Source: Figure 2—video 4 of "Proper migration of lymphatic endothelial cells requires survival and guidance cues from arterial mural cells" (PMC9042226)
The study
The authors image the trunk of living, anaesthetised zebrafish embryos while lymphatic vessels form, and use a two-photon laser (790 nm) to destroy chosen cells, testing whether mural cells (cells on the outside of arterial intersegmental vessels) matter to lymphatic endothelial cells.

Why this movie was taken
It is captioned as the control ablation, in which the laser is aimed at tissue next to a mural cell rather than at the cell itself. Ablation was done at 57 hours post fertilisation, followed by about 5 h of confocal time-lapse. Green: GFP driven by pdgfrb, used to mark mural cells; weaker pdgfrb expression also occurs in surrounding mesenchyme. White/grey: DsRed driven by lyve1b, in lymphatics and veins; the transmitted-light channel, also apparently grey, shows general tissue. Single panel, confocal stack images; printed clock, apparently h:min:s. No scale bar; the exact laser target is not marked.

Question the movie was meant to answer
After the laser is aimed beside a mural cell, what do the labelled cells do over the following hours, and what state are the vessel and its blood flow in?

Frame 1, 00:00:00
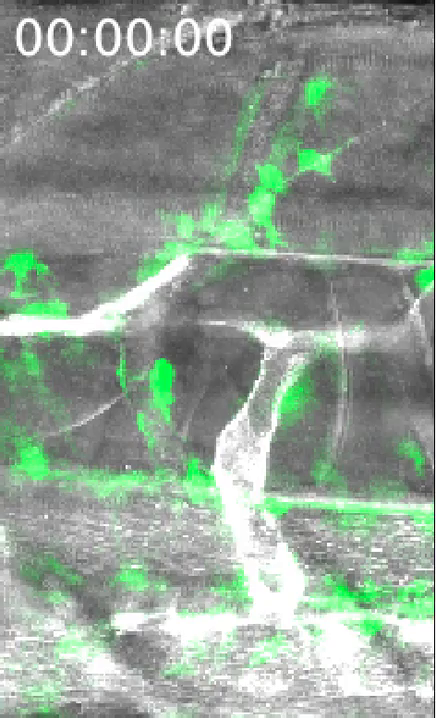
Lymphatic endothelial cells here are building the trunk lymphatic network beside intersegmental vessels, which link the dorsal aorta, just under the notochord, to dorsal tissue. In earlier zebrafish work, lymphatic progenitors pause at the horizontal myoseptum, then migrate along arteries, fibroblasts and pericytes under Vegfc and Cxcl12 signalling (reviewed in PMC11457512). Mural cells wrap these arteries and could supply such cues. The caption calls this the control, but a companion movie captioned as mural cell ablation shows what is clearly the same embryo, so the cells must tell us whether a mural cell was spared.

At clock zero, a strong lyve1b-positive strand, probably lymphatic endothelium, runs along the myoseptum and slants dorsally to a tip beside the likely artery. Elongated pdgfrb-positive cells line the artery between aorta and myoseptum. Farther dorsally, a thin pdgfrb-positive cell lies along the grainy track of the same artery, ahead of the lymphatic tip and in the position of a mural cell. It is still intact. Rounder or branched pdgfrb-positive cells nearby may be mesenchyme. The broad lyve1b-positive vessel joining the ventral vein is probably a venous intersegmental vessel. Grain in the axial vessels and artery suggests blood cells passing during the scan, although one frame cannot establish flow.

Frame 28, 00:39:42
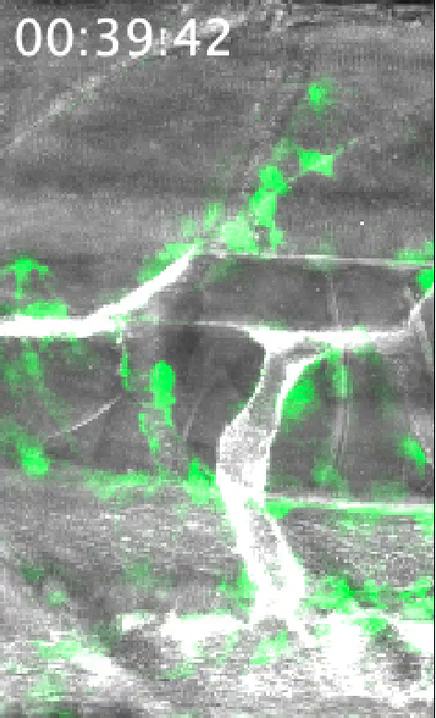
A mural cell on the dorsal stretch of the artery is lost. The thin pdgfrb-positive cell lying along the grainy arterial track is still there at 00:09 but gone at 00:19, and it has not returned by 00:39. Disappearance within one ten-minute step, while the pdgfrb-positive cells next to it stay sharp, suggests membrane rupture and escape of GFP rather than migration, and probably delayed death from laser damage. The companion movie of the same embryo, which shows only the fluorescent cells, loses it at the same step, so focal drift is an unlikely explanation. The fainter pdgfrb signal on the other side of the track also weakens, but gradually, and there drift could be enough.

The loss is local. The elongated mural cells between the aorta and myoseptum keep their shape and place around a grainy, open passage, and the dorsal artery keeps its grainy track. The vessel has therefore not visibly collapsed, although texture cannot show flow directly.

The lyve1b-positive strand stays anchored along the myoseptum and its dorsal tip hardly moves. On the other side, the lyve1b-positive link beside the venous vessel becomes brighter, through endothelial thickening or a small change in focal depth.

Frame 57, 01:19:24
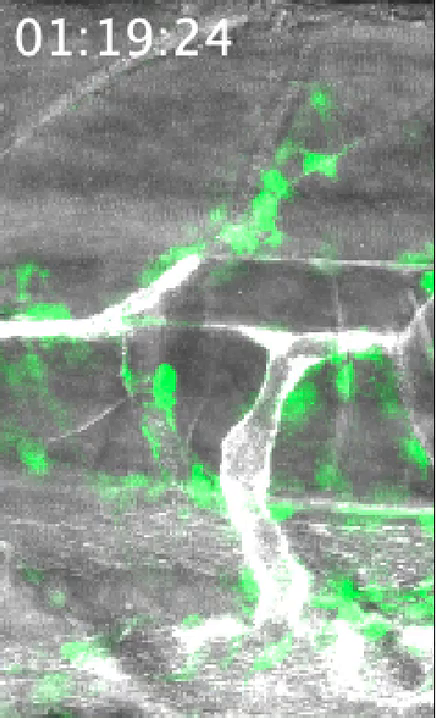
The artery's mural cover stays incomplete: no pdgfrb-positive cell has replaced the one lost from its dorsal stretch an hour ago. The loss has not spread. The elongated mural cells between the aorta and myoseptum keep their places, and the grainy passage between them stays open. Grain in the dorsal stretch becomes fainter. Because the same vessel's ventral passage is unchanged, a slightly different focal depth explains this at least as well as narrowing or reduced perfusion. The venous intersegmental vessel keeps its lumen, and streaks in the aorta fit continuing circulation.

The lyve1b-positive strand gains no clear ground. Its tip stays near the same dorsal pdgfrb-positive cells once tissue shift is allowed for. In the companion embryo whose mural cells persist, lymphatic cells fill the dorsal arterial stretch over about three hours, so a tip that stalls beside a bare stretch fits loss of local support or guidance. Slow migration for another reason remains possible.

At the neighbouring segment, the lyve1b-positive link looks fuller and an adjacent pdgfrb-positive cell looks more compact. A vessel beyond them also becomes clearer, so focal drift explains these changes at least as well as growth or pdgfrb upregulation.

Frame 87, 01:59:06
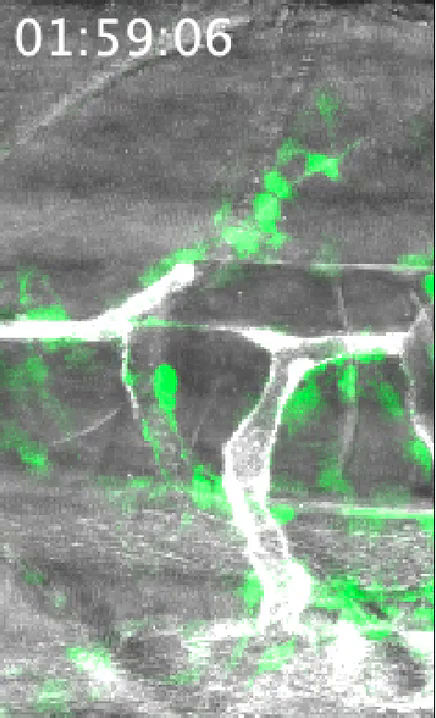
Lymphatic endothelium is probably sending a branch ventrally along the likely artery. The thin lyve1b-positive process hanging from the myoseptum strand was faint at 01:19. It brightens by about 01:39, then becomes traceable farther toward the aorta along the arterial flank, beside the pdgfrb-positive mural cells. In other zebrafish work, lymphatic cells leave the myoseptum both dorsally and ventrally along arteries, the ventral ones helping form the thoracic duct. Focal drift may contribute, since a lyve1b-positive vessel at the far neighbouring segment also brightens.

The dorsal tip does not advance. It becomes blunter and lies slightly farther from the dorsal pdgfrb-positive cells, suggesting a pause or slight withdrawal.

The elongated mural cells remain whole and in place, and the passage between them looks open, so cells survive nearby that could offer support or guidance. Grainy, shifting texture in the aorta still fits circulation, but flow in this artery remains unproven.

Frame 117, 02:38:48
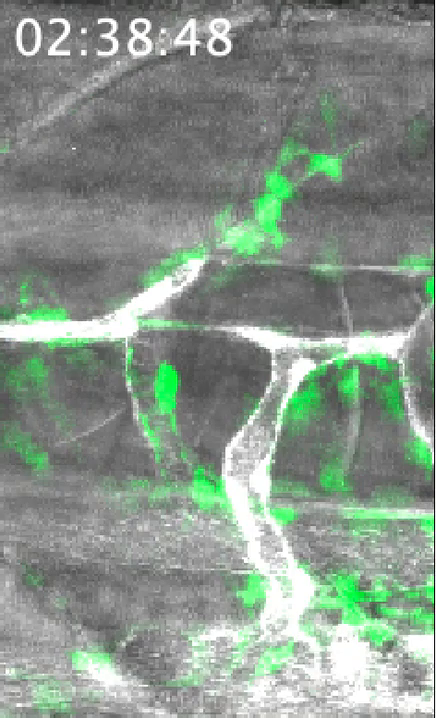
Lymphatic endothelium is extending ventrally along the stretch of artery that kept its mural cells. The lyve1b-positive process lengthens beside the elongated pdgfrb-positive cells, from about half of the way between myoseptum and aorta at 01:59 to about two-thirds now. The step-by-step lengthening favours real growth, perhaps guided by the artery or its mural cells, over a change in brightness alone.

The dorsal tip regains lost ground. From about 02:09 the blunt end of the strand tapers and creeps toward the dorsal pdgfrb-positive cells, so the earlier withdrawal was temporary, but it has made little net progress since the start. It also develops a dimmer centre between brighter edges, as if the cells are thinning, spreading or starting to form a lumen; a different focal slice could look similar.

The elongated mural cells stay whole along an open, grainy passage, while the dorsal stretch still lacks the mural cell lost before 00:19. Lymphatic movement therefore continues in this embryo, mostly on the side where mural cells remain. Shifting grain in the aorta and venous lumen fits circulating blood, though arterial flow is not shown directly.

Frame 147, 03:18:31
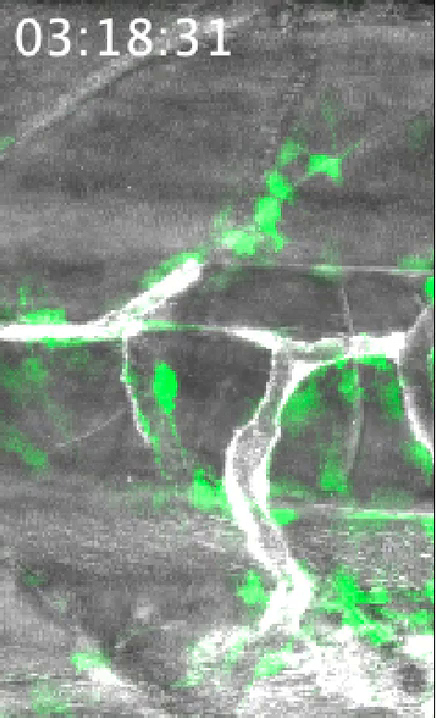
Lymphatic endothelial cells keep remodelling without net dorsal advance. The tip along the likely artery shortens slightly and becomes blunt and evenly lyve1b-bright again. The dim centre I noted at 02:38 has gone, so a transient change in cell shape or focal plane now seems likelier than a forming lumen. Such back-and-forth suits a tip that is probing its surroundings.

The ventral process becomes stronger and more continuous along the arterial flank, but its end gains little ground. Cell material may be moving into the process, supporting a real branch, although focal drift could add brightness.

The elongated mural cells remain whole beside the grainy arterial passage. Three hours after the dorsal mural cell disappeared, no pdgfrb-positive cell has taken its place along the artery ahead of the tip. The artery's dorsal track is still visible past the neighbouring pdgfrb-positive cells, fainter than at the start. The vessel has therefore not obviously broken down without that cell, though its dorsal perfusion is uncertain. Shifting streaks in the aorta still fit circulation.

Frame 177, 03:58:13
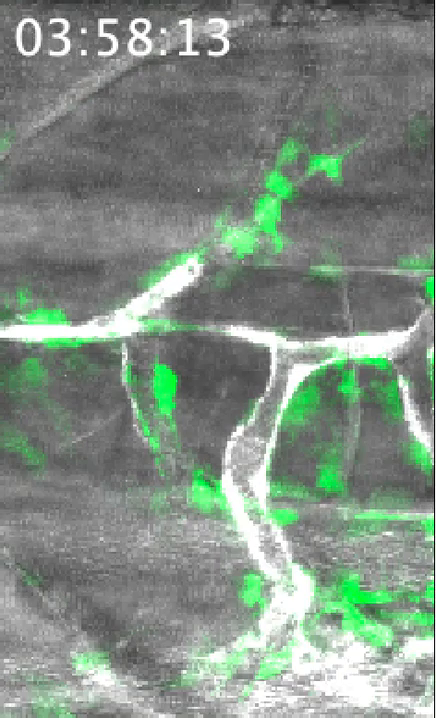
Lymphatic endothelium holds its ground, changing shape more than position. The dorsal tip stays short of the dorsal pdgfrb-positive cells, but its core becomes dimmer between lyve1b-bright edges, as at 02:38. Because this pattern has returned, I was too quick to dismiss a forming lumen; repeated flattening of the cells or focal drift fits equally well. The ventral process still follows the arterial flank but looks thinner and dimmer without lengthening, so its growth has levelled off short of the aorta.

The elongated pdgfrb-positive mural cells remain whole beside an open, grainy arterial passage, and the branched cells dorsal to the tip keep their chain. The dorsal arterial stretch remains without the mural cell it lost early on. Grain in the aorta beneath this artery is now weak, while the ventral vein stays strongly textured and the venous vessel keeps a lumen, so circulation probably continues and focal drift may explain the weaker aorta. The artery keeps its structure after losing one mural cell, although flow in it remains inferred.

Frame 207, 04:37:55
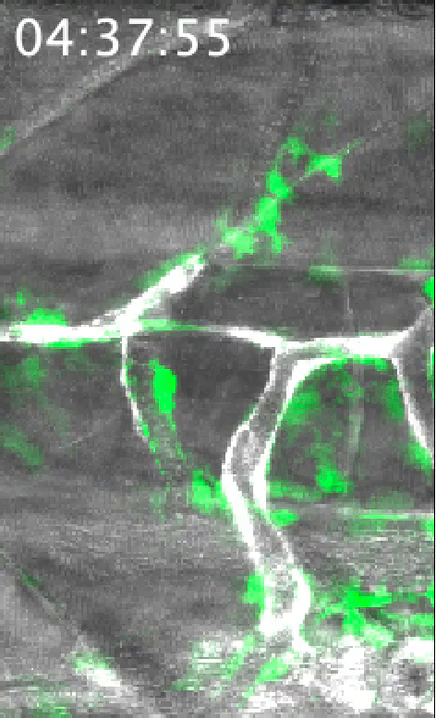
The venous intersegmental vessel appears to be opening at its base. Where it joins the large ventral vein, lyve1b signal filled most of the junction at 03:58. A grainy lumen appears there from about 04:08 and is wider by 04:37, with the wall now against a neighbouring pdgfrb-positive cell. The endothelium may be thinning or rearranging around a continuous channel, but a focal plane drifting into the vessel's middle could do the same. The texture inside fits blood cells draining through it.

Lymphatic endothelium along the artery makes little net progress. The dorsal tip becomes narrower and creeps very slightly toward the dorsal pdgfrb-positive cells, and the ventral process regains brightness without clearly lengthening, consistent with a persistent, slow branch.

The elongated mural cells below the myoseptum remain whole beside a better-resolved arterial passage, but the dorsal stretch still has no replacement for its lost mural cell. Nearly all the labelled cells therefore survive to four and a half hours, the dorsal mural cell being the exception, with arterial flow likely but still inferred.

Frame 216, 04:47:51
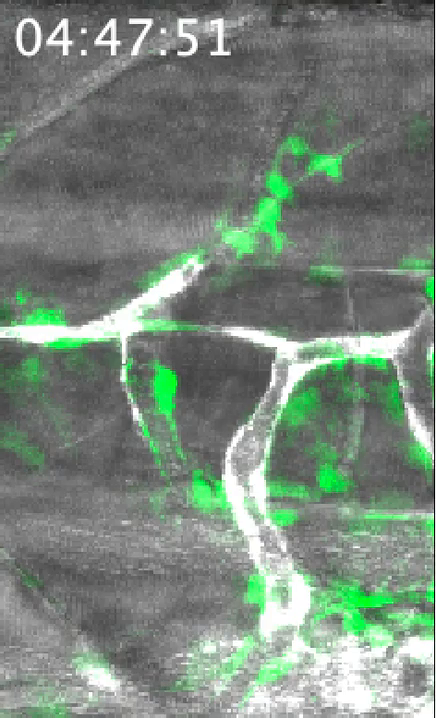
The venous intersegmental vessel is changing its apparent calibre rather than steadily opening. In this one time step its lyve1b-positive walls close in around the narrow middle stretch and much of the base, leaving a thinner grainy channel, while the bulge above stays open. The widening base I described at 04:37 was therefore not sustained. Shifts in endothelial shape or vessel filling could cause this, but so could a small change in focal depth. The texture still inside fits blood cells passing through.

Lymphatic endothelial cells hold position: the dorsal tip shows a slightly dimmer core without advancing, and the ventral process stays along the arterial flank. The elongated mural cells between aorta and myoseptum and the dorsal pdgfrb-positive chain remain whole, and the grainy arterial passage stays open. The mural cell lost from the dorsal artery before 00:19 has not been replaced after four and a half hours. The lymphatic cells thus survive with little dorsal migration beside an artery that keeps its structure, while its flow is likely but inferred from texture.

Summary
Lymphatic endothelial cells build the trunk network from the horizontal myoseptum; in earlier zebrafish work they migrate along arteries, fibroblasts and pericytes under Vegfc and Cxcl12 signalling (PMC11457512). At 00:00 a lyve1b-positive strand met the likely artery, and a thin pdgfrb-positive cell, probably a mural cell, lay along the artery dorsal to its tip. That cell was present at 00:09, gone at 00:19 and never replaced, while the elongated mural cells between aorta and myoseptum stayed whole to 04:47. The strand's dorsal tip then stalled: it blunted around 01:59, recovered by 02:38, and made almost no net advance. Its ventral process grew beside the surviving mural cells, mainly between 01:19 and 02:38, to about two-thirds of the way to the aorta, then levelled off. The venous vessel kept a lumen but became slowly narrower. Grain in the dorsal artery and in the aorta beneath it weakened, probably in part through focal drift.

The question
The movie answers partly, and not as its caption suggests. One labelled cell disappears abruptly from the dorsal artery soon after the laser treatment; the other mural cells and the lymphatic cells survive. A companion movie of the same embryo is captioned as mural cell ablation, and the embryo in the companion control is instead the one shown in the movie captioned as ablation with transmitted light. The two transmitted-light captions therefore appear to be swapped, and this movie is best read as a mural cell ablation. In the control embryo, the dorsal pdgfrb-positive cells persist and lymphatic endothelium fills the dorsal arterial stretch within about three hours; here it stalls. This contrast fits a need for mural cells in dorsal migration, but two embryos cannot prove it, and the exact target is unmarked. The artery does not visibly collapse: its ventral passage stays open and grainy throughout (compare 00:00, 02:38 and 04:47), and the dorsal track persists, fainter. This fits continuing blood flow, but frames ten minutes apart cannot show flow or its speed.

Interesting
1. The two ends of one lymphatic strand behave differently: the dorsal tip stalls where a mural cell was lost, while the ventral process extends beside mural cells that remain. Mural cells might guide or support lymphatic cells locally. Confidence is moderate for the contrast, low for cause. Ablating either the dorsal or the ventral mural cell in several segments, with matched neighbouring-tissue controls, would test this.

2. The dorsal tip repeatedly shows a dim core between lyve1b-bright edges (02:38, 03:58, 04:47), perhaps lumen formation starting or cells flattening. Confidence is low. A membrane reporter, high-resolution cross-sections and dye filling would separate these from a focal effect.

3. The venous vessel narrows gradually, by about a fifth at its bulge, and its base changes calibre between 04:37 and 04:47. Altered filling, endothelial shape or focal drift could be responsible. Confidence is moderate for apparent narrowing, low for cause. Fast imaging of labelled red cells, with three-dimensional diameters in ablated and control embryos, would also show whether losing one mural cell alters arterial flow.

